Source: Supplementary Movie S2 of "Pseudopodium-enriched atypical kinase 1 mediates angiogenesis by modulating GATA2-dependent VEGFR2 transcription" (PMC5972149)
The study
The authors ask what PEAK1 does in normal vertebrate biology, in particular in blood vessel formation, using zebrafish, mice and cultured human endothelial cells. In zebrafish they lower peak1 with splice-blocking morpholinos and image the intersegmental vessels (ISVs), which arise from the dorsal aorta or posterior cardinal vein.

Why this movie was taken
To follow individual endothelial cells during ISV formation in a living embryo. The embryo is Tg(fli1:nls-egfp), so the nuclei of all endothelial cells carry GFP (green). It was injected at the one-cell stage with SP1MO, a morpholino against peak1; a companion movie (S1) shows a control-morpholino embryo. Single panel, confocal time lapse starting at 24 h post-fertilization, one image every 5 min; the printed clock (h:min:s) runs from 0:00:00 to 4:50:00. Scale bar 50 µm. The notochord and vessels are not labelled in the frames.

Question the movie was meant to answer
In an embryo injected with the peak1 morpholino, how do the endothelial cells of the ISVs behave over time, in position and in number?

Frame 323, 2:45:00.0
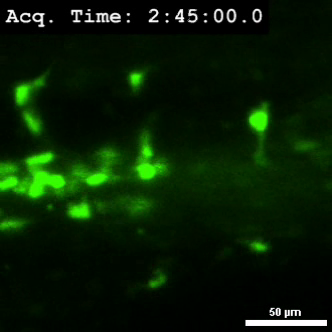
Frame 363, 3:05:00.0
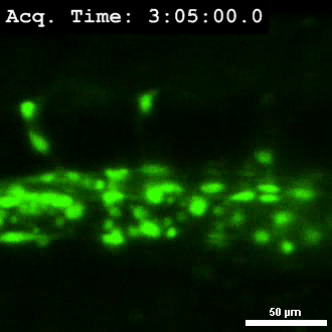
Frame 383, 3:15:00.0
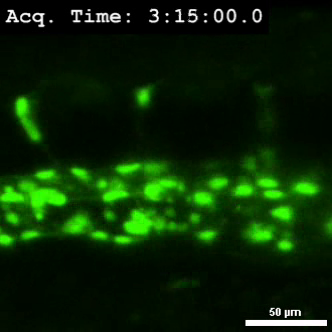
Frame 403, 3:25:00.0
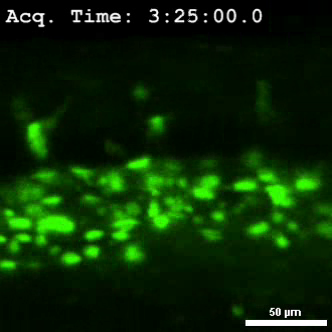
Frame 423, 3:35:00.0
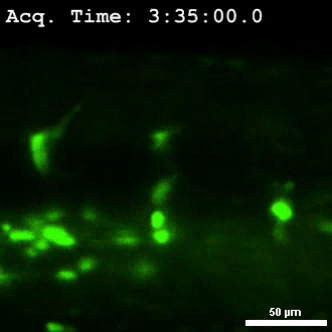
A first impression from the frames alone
One bright cell may advance and recoil repeatedly, by roughly 15-20 µm each time, over an attached rear. The notes treat the early third-sprout cell and the later spindle as possibly different. On the sheets, the bright cell and the middle sprout's top nucleus shift sideways by about the same amount between 2:55 and 3:35, so it could be one cell. My rough estimate of its depth below the middle leader is 26 µm at 2:55, 44 at 3:35, 30 at 3:45, 35 at 3:55, 43 at 4:00, 50 at 4:05 and 33 at 4:15. That gives two falls and two recoveries about 30 min apart, with the nucleus compact when low and spindle-shaped with a tail when high. If endothelial, this is cyclic traction and failure of dorsal adhesion, which differs from simple slow migration. If myeloid, it is a cell patrolling the sprout. The plane changes between 2:55 and 3:35, so the first fall is the weakest part.

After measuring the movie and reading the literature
A bright sprout cell drops and climbs back
In one zebrafish embryo with reduced peak1, one of one such very bright cells at a stalled vessel sprout slid about 23 µm towards the aorta in 15 minutes and climbed about 15 µm back in 10 minutes over a foot that stayed put; only this one excursion is secure, and the cell's type and the cause are untested.

Tests that would decide this cannot be run here: an endothelial or myeloid marker, z-stacks through the plane changes, a laser cut, and more embryos. The one repeat test that could be run went against the claim: of two claimed falls and recoveries, one is secure (1 of 2), in one cell of one embryo.

The question is whether the very bright cell at the third sprout really falls back, or only seems to as the embryo and plane shift. The complete 5-min series can be recovered because alternate time points flash by for one frame.

From 3:45 to 4:15 the movement is real. Registered to four landmarks, the nucleus rises 6.7 µm, descends 22.6 µm in 15 min and climbs 14.6 µm in 10 min, while its hand-marked foot stays within about 4 µm. Rotation is at most 1.4 degrees and landmark scatter about 4 µm. Each landmark alone gives a fall of 21-25 µm and a recovery of 13-16 µm. Single steps, 6-9 µm, barely exceed the worst landmark step, 6.8 µm; the sums do. In the control movie 0 of 4 tracked nuclei fell more than 1.9 µm.

The earlier cycle is not secure. From 3:00 to 3:25 another plane is shown without the bright cell. About half of the apparent first fall comes from a longer leader-to-foot distance, and the first recovery falls on a second field jump with a 10 µm sideways shift. The shape rule is partial: the cell was compact while high before 3:00.

What is the cell? Before 3:00 it stands at a sprout position for nearly three hours with a tail on a basal foot, as an endothelial tip cell would. The later cell resembles it in offset, brightness and fork. Against this, it moves faster than control sprout nuclei, and a dim tip lies well dorsal to it. Green cells crawling in the ventral field are faster still and dimmer, so speed does not settle a myeloid identity. I put endothelial at about 50%, myeloid 30%, dying cell 12%. Traction, adhesion failure, recoil and any role of peak1 are untested; the descent was no faster than the climb.

The source paper reports impaired migration and fewer cells, not this behaviour. The nearest opened paper shows tip-cell protrusions retracting to the aorta in aquaporin mutants; retraction is also known in losing tip cells and repeated protrusion in the brain. What is left is a single cell body falling and recovering over a steady foot, seen once before it leaves view.

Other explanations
1. GFP-positive myeloid cell visiting the sprout (about 30%). For: speed, changing shape, branched processes; green cells do crawl in the ventral field. Against: linked by eye in a check, those crawlers move about 16-24 px (10-15 µm, not drift-corrected) per 5 min at 2:30-2:50, somewhat faster than the bright cell's 6-9 µm, and peak at about 115-180 there against saturation here; and the bright cell, if one cell, stayed about three hours at a sprout position. Needs a marker.
2. Dying or fragmenting endothelial cell (about 12%). For: compact brightness, small round bodies, dimming; the paper reports lower survival of PEAK1-depleted HUVECs. Against: it re-extends to a spindle at 4:15; dimming coincides with focus change; the bodies may belong to the other sprout.
3. Other, including a different fli1-positive cell (about 8%).
Separate question, one cell or two: about 25% that the cells before 3:00 and after 3:45 differ. For: two plane jumps and the sideways shift. Against: same offset across the first gap, brightness, tail and fork. The secure excursion does not depend on it; the endothelial argument does.
4. Tilt or drift: excluded for 3:45-4:15, but accounts for about half of the first fall.
5. Mitotic rounding: unlikely; no daughter pair seen, and the cell is round (elongation 1.1-1.5) for over an hour at 1:40-2:55.

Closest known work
Nearest: PMC11841990 (passages opened): in aqp1a.1;aqp8a.1 mutants some zebrafish tip-cell protrusions retract to the aorta so that no ISV forms. Same: failing ISV sprout going back. Different: protrusion, terminal. Left as new: only that one cell body goes down and comes back over a steady foot, if it is endothelial.
PMC4720519 (passages opened): endothelial cells that lose calcium response during tip selection retract their sprout. One-way, earlier stage.
PMC12702683 (passages opened): brain tip cells extend and retract protrusions repeatedly, persistently in cxcr4a mutants; a Vegfr2 inhibitor makes budding sprouts retract. Same: repetition, and loss of Vegfr2 signal. Different: brain, days later, protrusions.
PMC10214536 (passages opened): talin1 mutants have short-lived filopodia and slightly short ISVs; no cell-body recoil in passages read.
PMC4325377 (passages opened): UXT morphant tip cells stall at the horizontal myoseptum in fli1:nEGFP; no recoil in passages read.
PMC5493593 (passages opened): macrophages associate with trunk vessels at 54 hpf; ISV formation unaffected by macrophage ablation. Bears on the myeloid rival.
PMC1877083 (passages opened): lysC-labelled cells crawl along the caudal vein wall at 6 dpf. Bears on the myeloid rival.
PMC7567607 (opened): no match for retraction terms.
No paper found describing a sprout nucleus falling and recovering 15-20 µm over a fixed foot; searches cover titles and abstracts only.

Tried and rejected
Tilt or drift as full explanation: rejected for 3:45-4:15 by four-landmark registration and by each landmark alone. Repeated frames: each printed time is a distinct image. Same motion in neighbours: middle and left leaders keep their relative height within 1.9 µm; against the lower nucleus, however, they vary by 8.0-9.3 µm. Repetition in control: 0 of 4 nuclei. Two cycles: rejected, because the first fall spans another plane and the first recovery coincides with a field jump. 'Compact when low, spindle when high' as a rule: rejected in general, since the earlier cell is compact while high. Equal speed to the ventral crawlers, which I stated in the first draft: withdrawn; they are somewhat faster. The nucleus tracker was checked against pictures of the same images; the foot was marked by eye.

